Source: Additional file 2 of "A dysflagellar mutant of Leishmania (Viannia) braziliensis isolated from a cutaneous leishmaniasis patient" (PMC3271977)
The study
The authors characterise a Leishmania (Viannia) braziliensis isolate, EFSF6, grown from a skin biopsy of a cutaneous leishmaniasis patient in Brazil. They compare it with the reference strain M2903 in shape, movement, growth and infectivity to macrophages, mice and sand flies. Promastigotes are the extracellular form of the parasite, found in the sand fly gut and grown in culture.

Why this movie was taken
It shows the reference strain, L. (V.) braziliensis MHOM/BR/75/M2903, as the comparison for a matching movie of EFSF6. Live promastigotes are filmed in M199 liquid medium at 72 h of a culture started with 1 × 10^6 parasites/ml. It is a single field in phase contrast, with no fluorescent marker or stain; the yellow-brown colour does not report anything. The video is described as a representative 30 seconds. No clock or scale bar is visible in the first and last frames, and the magnification of the movie is not stated.

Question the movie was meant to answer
How do live promastigotes of the reference strain move and how are they arranged in culture?

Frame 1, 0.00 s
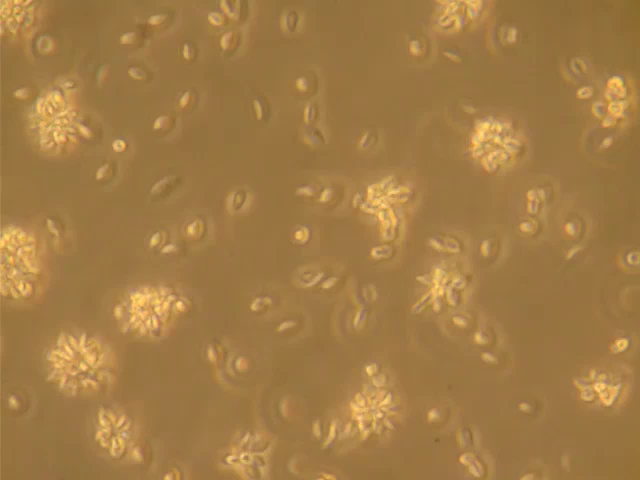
The promastigotes of this reference strain are living both as single cells and in tight rosettes after 72 h in culture. About a dozen clusters, from a handful of cells to several dozen, sit among many free parasites, most of them single, with some pairs and short groups. In the looser rosettes the spindle-shaped bodies radiate like petals, tapered ends outward. In other Leishmania cultures the flagella meet at the rosette centre and hold the cells together; that probably applies here, but no flagellum is resolved.

Each promastigote has a microtubule corset that keeps the body elongated and one anterior flagellum. In trypanosomatids the flagellar beat usually runs from tip to base, so the flagellum pulls the cell forward, and it also serves to attach the parasite to the sand fly gut. Free cells here range from slender to oval to nearly round, which could reflect different growth stages, division, or spindles seen end-on. Paired bodies may be dividing or merely touching.

At 72 h, from a 10^6/ml start, the culture is probably still multiplying or nearing stationary phase. The movie asks whether free cells swim, and whether rosettes hold together, turn or shed cells. One still frame cannot show motility.

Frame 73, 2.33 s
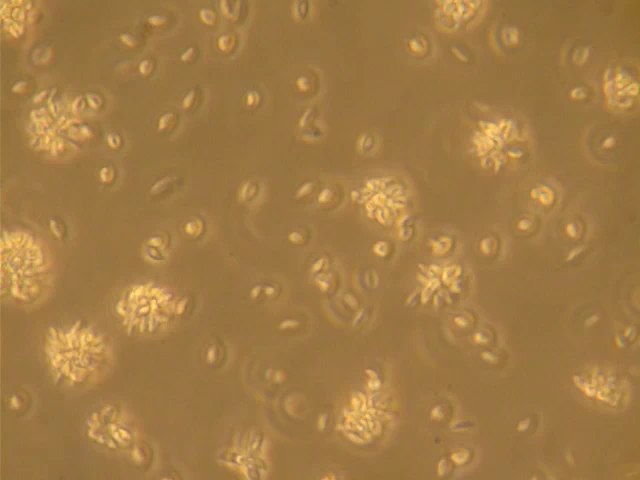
The rosettes are driven by live flagella: within about two seconds their petals swing and the clusters turn, yet nearly all hold their place and stay together. The rosette near the middle draws its trailing cells in from a ragged tail to a rounder cluster, and the loose cluster at the right margin tumbles and shifts by roughly a cell length or two. Probably each flagellum pulls on a shared centre in a different direction, so the forces mostly cancel as travel but still produce jostling and rotation.

Many free promastigotes barely move, so bulk flow cannot explain the churning. Others pivot: several slender cells become compact and round within a second or so, much too fast for the microtubule corset to be remodelled. This favours the end-on explanation for at least some round cells. A small group beside the right-hand rosettes also turns as a unit, suggesting its members are physically joined, by incomplete division or adhesion.

A few free cells travel. One member of a close pair between the left-hand rosettes loops out by a body length or two, nears the rosette below and comes back to its partner. Another cell enters at the right margin and, by the end, is moving inward past still neighbours, probably by flagellar swimming.

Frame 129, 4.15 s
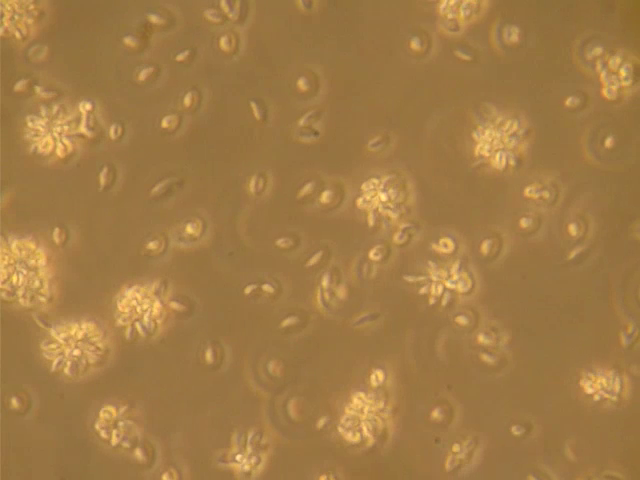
A free promastigote now makes a sustained swim: the cell that entered at the right margin crosses about five body lengths in under two seconds, slightly out of focus, and reaches the short chain of cells below the loose rosette. Cells it passes stay put, so flagellar thrust is the likely cause and flow is not.

The rosettes stay intact while individual promastigotes strain at their edges. In the lower of the two left-margin rosettes, one unusually slender cell projects well beyond its neighbours, swings, nearly drops from view, then reappears as a thin, curved strand still touching the rosette. It may be joining, leaving or merely pivoting on a tether; part of the strand could be flagellum, but that is not resolved. The next rosette keeps an outlying cell that swivels at its margin without clearly escaping, so attachment at the edge appears looser than in the core.

The close pair above these rosettes stretches apart within about a second, and one member ends up beside a neighbouring round cell, so such contacts can be brief. Elsewhere, compact cells become slender again, strengthening the end-on explanation. Most free cells still pivot or stay in place. In other work, Leishmania rotates with an asymmetric base-to-tip beat and swims forward with a tip-to-base one (PMC7595685), which could underlie both behaviours here.

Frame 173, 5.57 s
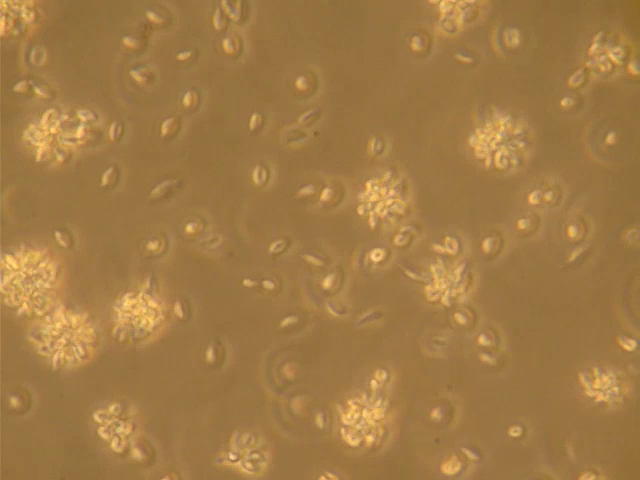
Two rosettes are being brought into contact at the left margin: the lower one shifts toward its larger neighbour, the larger one moves slightly to meet it, and the gap closes within about 1.4 s, mostly toward the end. Nearby free cells hardly move, so flow is a poor explanation. The slender cell noted earlier lies in this gap and repeatedly spans it, so it may be a bridge between the clusters rather than a cell leaving. It could be pulling them together, but unbalanced flagellar beating within either rosette could do the same. Contact alone does not show fusion, although merging like this could be one way rosettes grow, alongside division.

The cell that had ended up beside a round neighbour moves off again, tumbling from slender to ring-like and back, which supports brief, weak contact. The loose rosette right of centre pulls its splayed petals into a tighter cluster, while one slender cell still projects.

The swimmer that came from the right margin does not settle at the chain of cells it reached. It seems to pass beneath or above them, comes out on the far side still out of focus, and gains about three more body lengths, so it probably travels at a different depth. Most single cells merely pivot.

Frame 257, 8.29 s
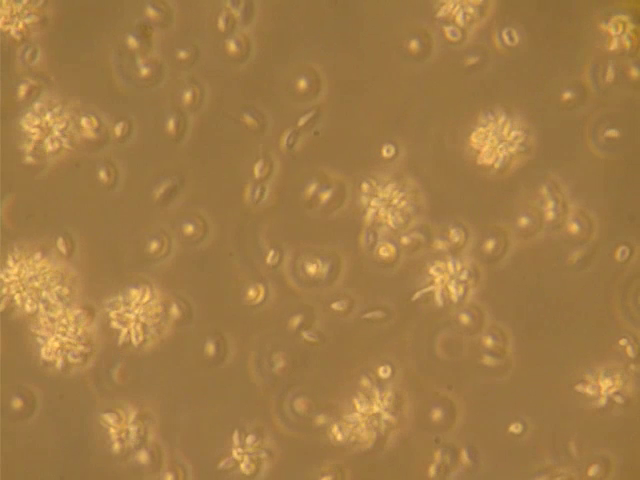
Rosettes can both join and loosen here. The two touching at the left margin stay pressed together and their contact widens until the boundary is hard to place, although shared flagellar attachment, and so true fusion, remains unproven. Just above, another rosette draws into a rounder cluster while a small lobe of cells is left beside it, the gap opening over about the last 1.5 s. The core probably holds by denser contacts than the edge; a thin tether could still link the two.

The long-distance swimmer keeps going: from the chain below the loose rosette it crosses another six or so body lengths in 2.7 s, between the lower-middle rosette and the free cells above it, and ends close to an isolated cell. Neighbours barely shift, so this is probably sustained flagellar swimming, at somewhat over two body lengths per second.

The tumbling cell that left its round neighbour also travels, more slowly and unsteadily, covering about three body lengths before stopping just below another free cell to make a stacked pair. Nearby, an end-to-end pair folds through a V into one compact shape, as if hinged; this suits late division with the daughters still joined, though adhesion at one tip would look alike.

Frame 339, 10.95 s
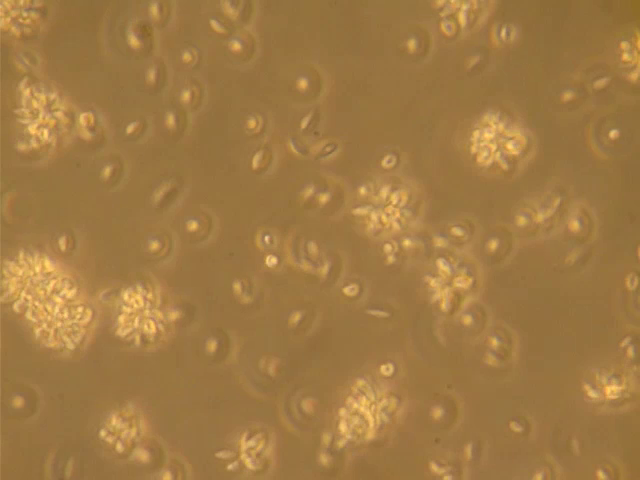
The left-margin rosettes now act more like one assembly: the lower one draws upward, the waist fills in, and by the end they form a continuous, elongated mass. Individual promastigotes still shift within it, so the cells are probably rearranging around neighbouring centres, though shared flagellar attachment cannot be seen. A slender cell reaches from the next rosette into the gap between them, but no pulling follows. The lobe beside the upper-left rosette looks more tethered than shed: it swings, becomes rod-like, then rounds up again beside the margin.

Several free parasites swim past still neighbours. The long-distance swimmer meets the isolated cell, overlaps it briefly, and one of the two, probably the swimmer, goes on for six or so body lengths before tipping end-on beside a round cell. The lower member of the stacked pair, the recent arrival, slips away again and ends about three body lengths off beside two slender cells, making a loose trio. At the lower left, an out-of-focus cell skirts the small rosette there and moves on toward the corner.

Repeated meetings and partings could seed small clusters if contacts last; so far they have not. Right of centre, the projecting cell folds back among the petals, so it was pivoting, not escaping.

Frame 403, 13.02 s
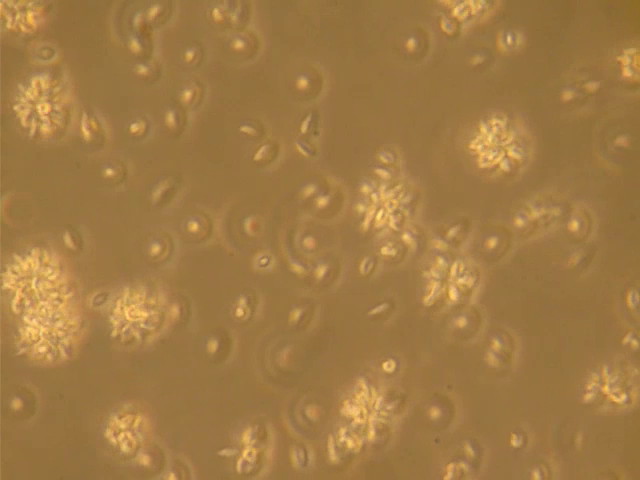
A free promastigote now reaches a rosette by what is probably flagellar swimming. The recent arrival in the loose trio leaves within about half a second, crosses two to three body lengths and ends lengthwise against the edge of the middle rosette, beside a round cell already there. A second cell, from below the same rosette, shifts a body length or more toward its satellite cells. Nearby free parasites stay put, so flow is unlikely. This could be recruitment, but contact alone does not show attachment; chance encounter is as likely as attraction. The trio itself was only another brief meeting.

The merged left-margin rosettes swing as a hinged pair: the lower lobe moves under the upper one, turning the long axis nearly upright without separation. Persisting through this suggests real adhesion, though two lobes remain recognisable, so they have not reorganised around one centre. The slender cell beside them stays in the widening gap, weakening the idea that it pulls clusters together.

The large lower-middle rosette is drawing out into two lobes, still in contact.

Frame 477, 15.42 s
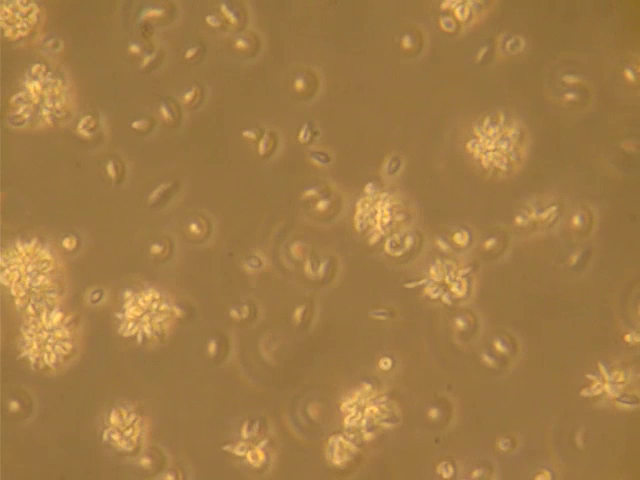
The joined left-margin rosettes are separating back into two recognisable units. Their shared waist narrows, especially late in the interval, and each lobe rounds up with its petals radiating again, though they still touch. They probably kept separate attachment centres throughout, so my earlier "one assembly" overstated it: this looks like adhesion or interlocking rather than fusion.

The large lower-middle rosette shows a similar partition, with a newcomer. A free promastigote reaches the tip of its lower lobe, lies against it for about a second, and is then hard to tell from the lobe's cells as the tail gathers into a small, compact cluster beside the main one. It may have been recruited or may lie just beneath. If the narrow contact gives way, this would be a rosette dividing by fission, but so far the parts remain adjacent.

The cell that had just reached the middle rosette slides along its upper edge to the far flank and within about 1.3 s can no longer be told from the petals, so it may have joined or gone beneath. The round cell it had met stays clear by a visible gap. The satellites below curl up against the margin. Most free promastigotes just pivot in place.

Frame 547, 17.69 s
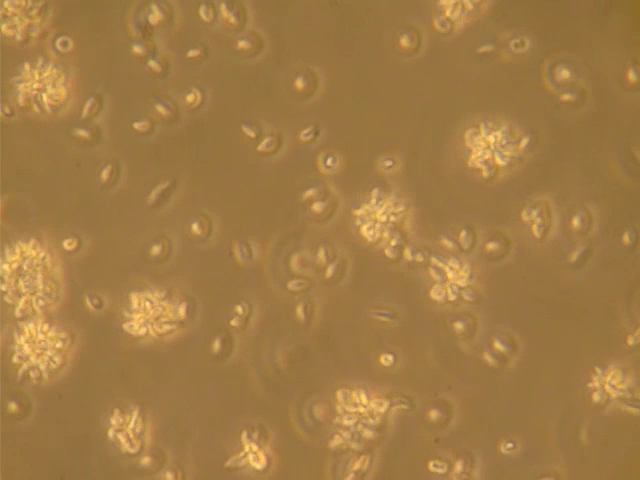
A promastigote separates from the middle rosette. A slender cell at its lower-left edge swings outward, parts from the petals at about 16 s, and moves three to four body lengths in under two seconds, overlapping a pair of free cells on the way; one cell then continues beyond them. It was probably released, although a cell passing beneath the rosette would look similar, and it could have changed places with one of the pair.

The two left-margin rosettes continue to come apart. Their waist thins gradually to a few cells, and by the end a narrow clear gap lies between them, with each petal array intact. This supports two independent attachment centres joined by weak edge contacts, although an unresolved tether could remain.

The lower-middle rosette is not dividing cleanly: its compact side cluster loosens and is drawn back under the main body while a few cells trail below. Reshuffling of loosely held cells fits better than fission.

Beside the upper-left rosette, a curled body opens into two slender promastigotes. If this is the lobe I called tethered, it was a small pair now free of the margin. The middle rosette's satellites uncurl into a short chain reaching almost to the loose rosette, but neither rosette is visibly pulled. Most single cells still turn in place.

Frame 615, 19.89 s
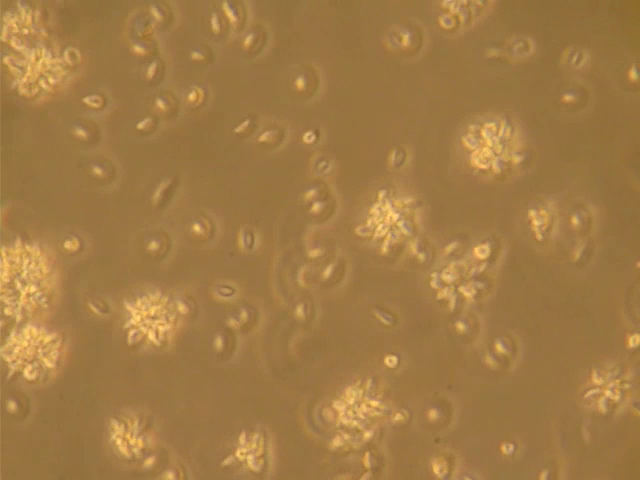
The swimmer that came from the edge of the middle rosette keeps travelling. It moves three to four body lengths in about two seconds along a gentle arc, passing the folded pair without stopping, while its neighbours stay put. This is probably flagellar propulsion, and it suggests that a cell leaving a rosette can swim off at once rather than settle beside it. Near the top, another free cell enters the field and swims to a round cell, overlapping it by the end.

The two upper-left rosettes come together: the lower one shifts toward the corner cluster and their gap closes over about the last second. A round cell beside them ends against the joined margin, and a small cell at the lower rosette's outer edge reaches its petals and can no longer be told apart. Both could be recruitment, but the left-margin pair shows that such contacts can loosen. That pair stays side by side with only a narrow gap, so a weak tether remains possible.

The middle rosette's satellite chain shortens without drawing in the neighbouring rosette, whose petals splay open instead, which further weakens the bridge idea.

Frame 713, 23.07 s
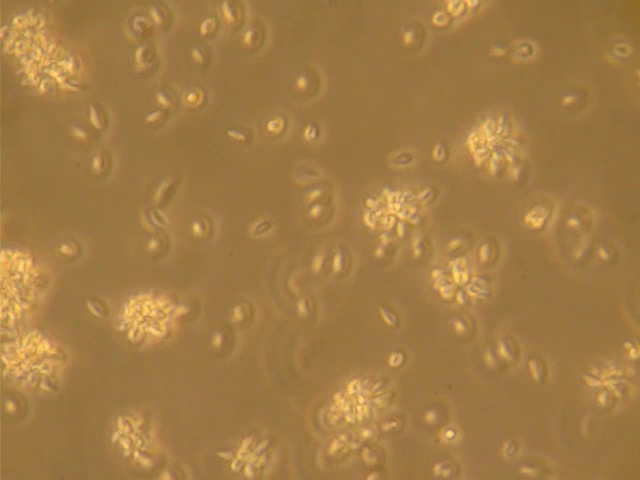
Several free promastigotes swim, each along its own path, while neighbours stay put, so flagellar thrust is the likely cause. The cell that had entered from the top overlaps the round cell there, and one of the two then leaves and travels five to six body lengths in about 2.5 s, almost straight, ending near the compact cell above the middle rosette. The swimmer beyond the folded pair covers a similar distance in about three seconds and passes a round cell before slowing. Near the right margin, a small cell leaves the field and, about a second later, one comes back in lower down; a single cell circling would explain this. Sustained runs are within this strain's ability at 72 h, though only a minority show them.

A slender promastigote emerges at the edge of the rosette near the right margin, parts from it by about 21 s and moves about three body lengths away. It may have detached, or simply passed beneath.

The left-margin pair touches again, so its contact is reversible. The upper-left pair stays joined as one elongated mass, and the round cell beside it can no longer be told apart. The lower-middle rosette again separates into a main body and a loose lower fringe, which fits repeated reshuffling better than fission.

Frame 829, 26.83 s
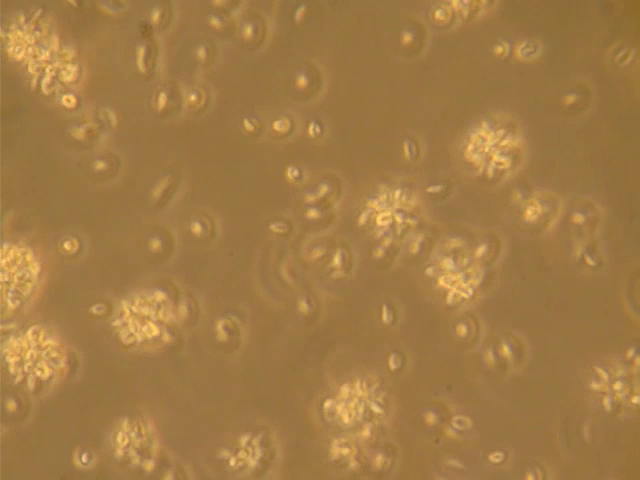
Free promastigotes skirt the rosettes as well as meet them. The swimmer above the middle rosette touches the cell projecting at its upper edge but does not stop: it runs down the flank, becomes hard to follow under the lower margin, and probably the same cell comes out on the far side, about eight body lengths along in all. So contact with a rosette need not mean joining. The projecting cell slowly draws clear. On the opposite edge a slender cell stretches out from the petals, separates at about 25 s and ends beside two round cells; it was probably released, though it too could have come from beneath.

The cell that emerged from the right-margin rosette swims round the nearby pair and arcs six to seven body lengths to the loose rosette, going out of focus at its edge. One cell may thus move between rosettes, but attachment at the end is unproven and chance could explain the arrival. At the right margin, a cell again curves out of the field and returns lower down, as circling would produce.

The swimmer from beyond the folded pair resumes and covers about six body lengths to the cells below the upper-left rosettes. Two single cells near the left-hand rosette draw into a compact doublet. The left-margin rosettes part again, while the upper-left pair stays joined, a round cell distinct at its lower tip.

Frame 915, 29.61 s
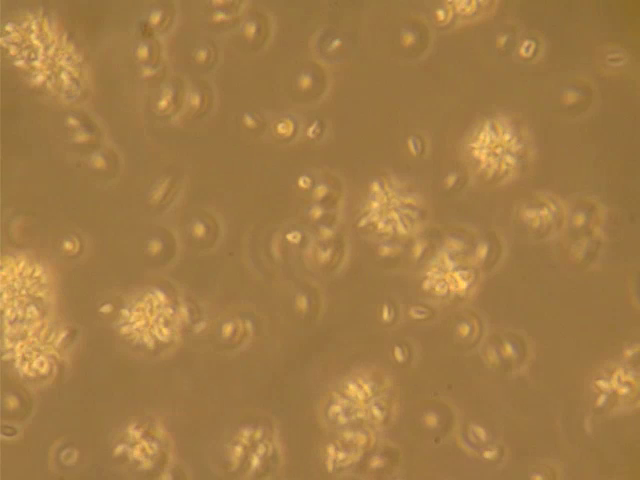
The two left-margin rosettes make contact again. They stay narrowly separated for most of the interval, then close within about the last half second as the lower one's petals stretch upward into its neighbour. Repeated parting and meeting without travel suggests that unbalanced flagellar beating jostles clusters that already lie close, and weak edge adhesion holds them briefly.

Free cells go on arriving at rosettes. The swimmer that skirted the middle rosette covers six or so body lengths in about two seconds to the doublet beside the left-hand rosette; it overlaps the doublet, and a cell then comes out on the far side and ends near that rosette's edge, though which cell is uncertain. The swimmer below the upper-left rosettes slides along their joined flank and by about 29 s can no longer be told from the petals. It may have joined or slipped beneath. The round cell at the tip is also no longer distinct. At the right margin, the looping cell curves out of the field once more.

A cell also leaves: one protrudes from the lower edge of the loose rosette, separates at about 28.3 s, tips end-on and then turns slender. It was probably shed, unless it came from beneath.

Overall, rosette cores persist at 72 h while their edges and mutual contacts keep changing. Most free cells pivot, and a minority swim.

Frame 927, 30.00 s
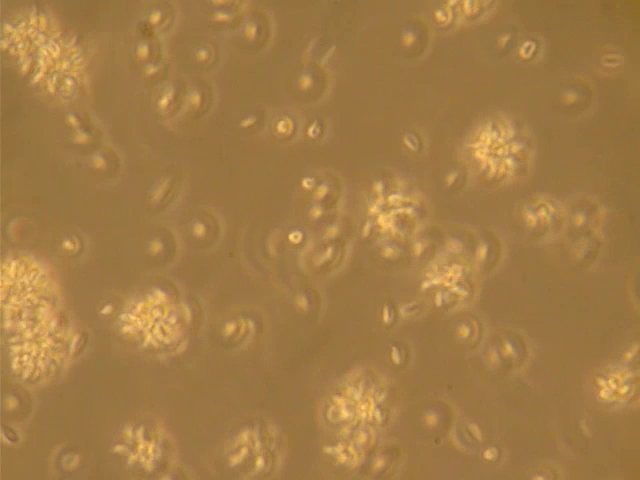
The rosettes keep flexing but no core breaks up in this last 0.4 s, so their cohesion outlasts the constant beating within them. The left-margin pair presses together more broadly and its waist fills in, but this contact has reopened before, so it still does not show fusion. The right-margin rosette draws its splayed petals into a tighter cluster, while the loose rosette right of centre opens slightly. Both changes fit shifting flagellar forces on cells that remain attached.

The slender promastigote below that loose rosette pivots and closes about half a body length toward an upright neighbour that stays put. It shows no pull back toward the rosette, so if it was shed, it is now free. The swimmer that had reached the left-hand rosette can no longer be told from the petals; it may have joined or slipped beneath. Most other free cells only pivot, one near the lower right turning from oval to round, again probably end-on.

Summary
The promastigotes live as rosettes and as free cells, both moved by what is probably flagellar beating. In a rosette, cells radiate from what is probably a shared attachment, so their thrusts mostly cancel. Petals swing and clusters turn (2.33 s), but most rosettes travel little. There are two exceptions: the upper-left one drifts about four body lengths over the movie, and a small upper-right cluster moves up, then slides out of the field at the right margin by about 15 s. The other cores persist.

Rosette edges are looser. The left-margin pair meets at 5.57 s, separates by 17.69 s, and touches and parts again before the end. The upper-left pair joins near 19.89 s and stays together. The lower-middle rosette splits into lobes and regroups without clear fission. Cells appear to leave the middle rosette at about 16 and 25 s, the right-margin one at about 21 s and the loose one at about 28 s. Others reach rosette edges, but at least one such visitor probably swims on past.

Most free cells pivot, switching quickly between slender and round outlines, probably as they tip end-on. A minority swim, and do so from early on: one crosses much of the field between about 1.5 and 10.6 s, some 20 body lengths at a little over two per second.

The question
The movie answers this partly. Arrangement is clear: promastigotes occur as about a dozen rosettes among many single cells, pairs and short groups, already at 0.00 s and still at 30.00 s. Movement is clear in kind: rosettes flex and turn with limited drift, most free cells pivot, and several swim many body lengths (1.5–10.6 s, and repeatedly from 16 s on), some ending at rosettes. The matching EFSF6 movie shows larger, more merged clusters that vibrate, and no free cell making such a run, so swimming differs between these two fields.

It does not show how the flagella beat or where they attach, since none is resolved. Without a scale, speeds are available only in body lengths. One field per strain cannot give typical proportions.

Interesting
1. Swimmers can move between clusters. One cell leaves the edge of the middle rosette at about 16 s and, allowing for a possible exchange with cells it meets, reaches the upper-left rosettes near 29 s. Another goes from the right-margin rosette to the loose one between about 21 and 26 s. I am fairly confident of the paths, less so that either cell was attached at start or end, since cells may pass beneath. Mixing differently labelled cultures and filming in depth would test exchange, and would also show whether touching rosettes fuse.

2. Swimming styles differ: long, nearly straight runs, slow tumbling trips, and repeated loops at the right margin from about 21 to 28.6 s, always in the same sense and probably by one cell. In L. mexicana, metacyclic forms make straight runs with sharp turns and procyclic forms swim slowly along helical paths (PMC8238501), so stages may be mixed here. That is a guess; stage markers with three-dimensional tracking would test it.

3. Some free cells stay put for 30 s while neighbours swim; one large oval cell left of centre barely changes position or orientation. It may be stuck to the surface, dividing or dying. A small group right of centre is compact at 2 s, drawn out at 11–15 s and compact again from about 16.6 s, so it changes posture without clearly becoming a new rosette. Viability dye, a flagellar marker, nuclear and kinetoplast staining, and non-adhesive chambers would help.

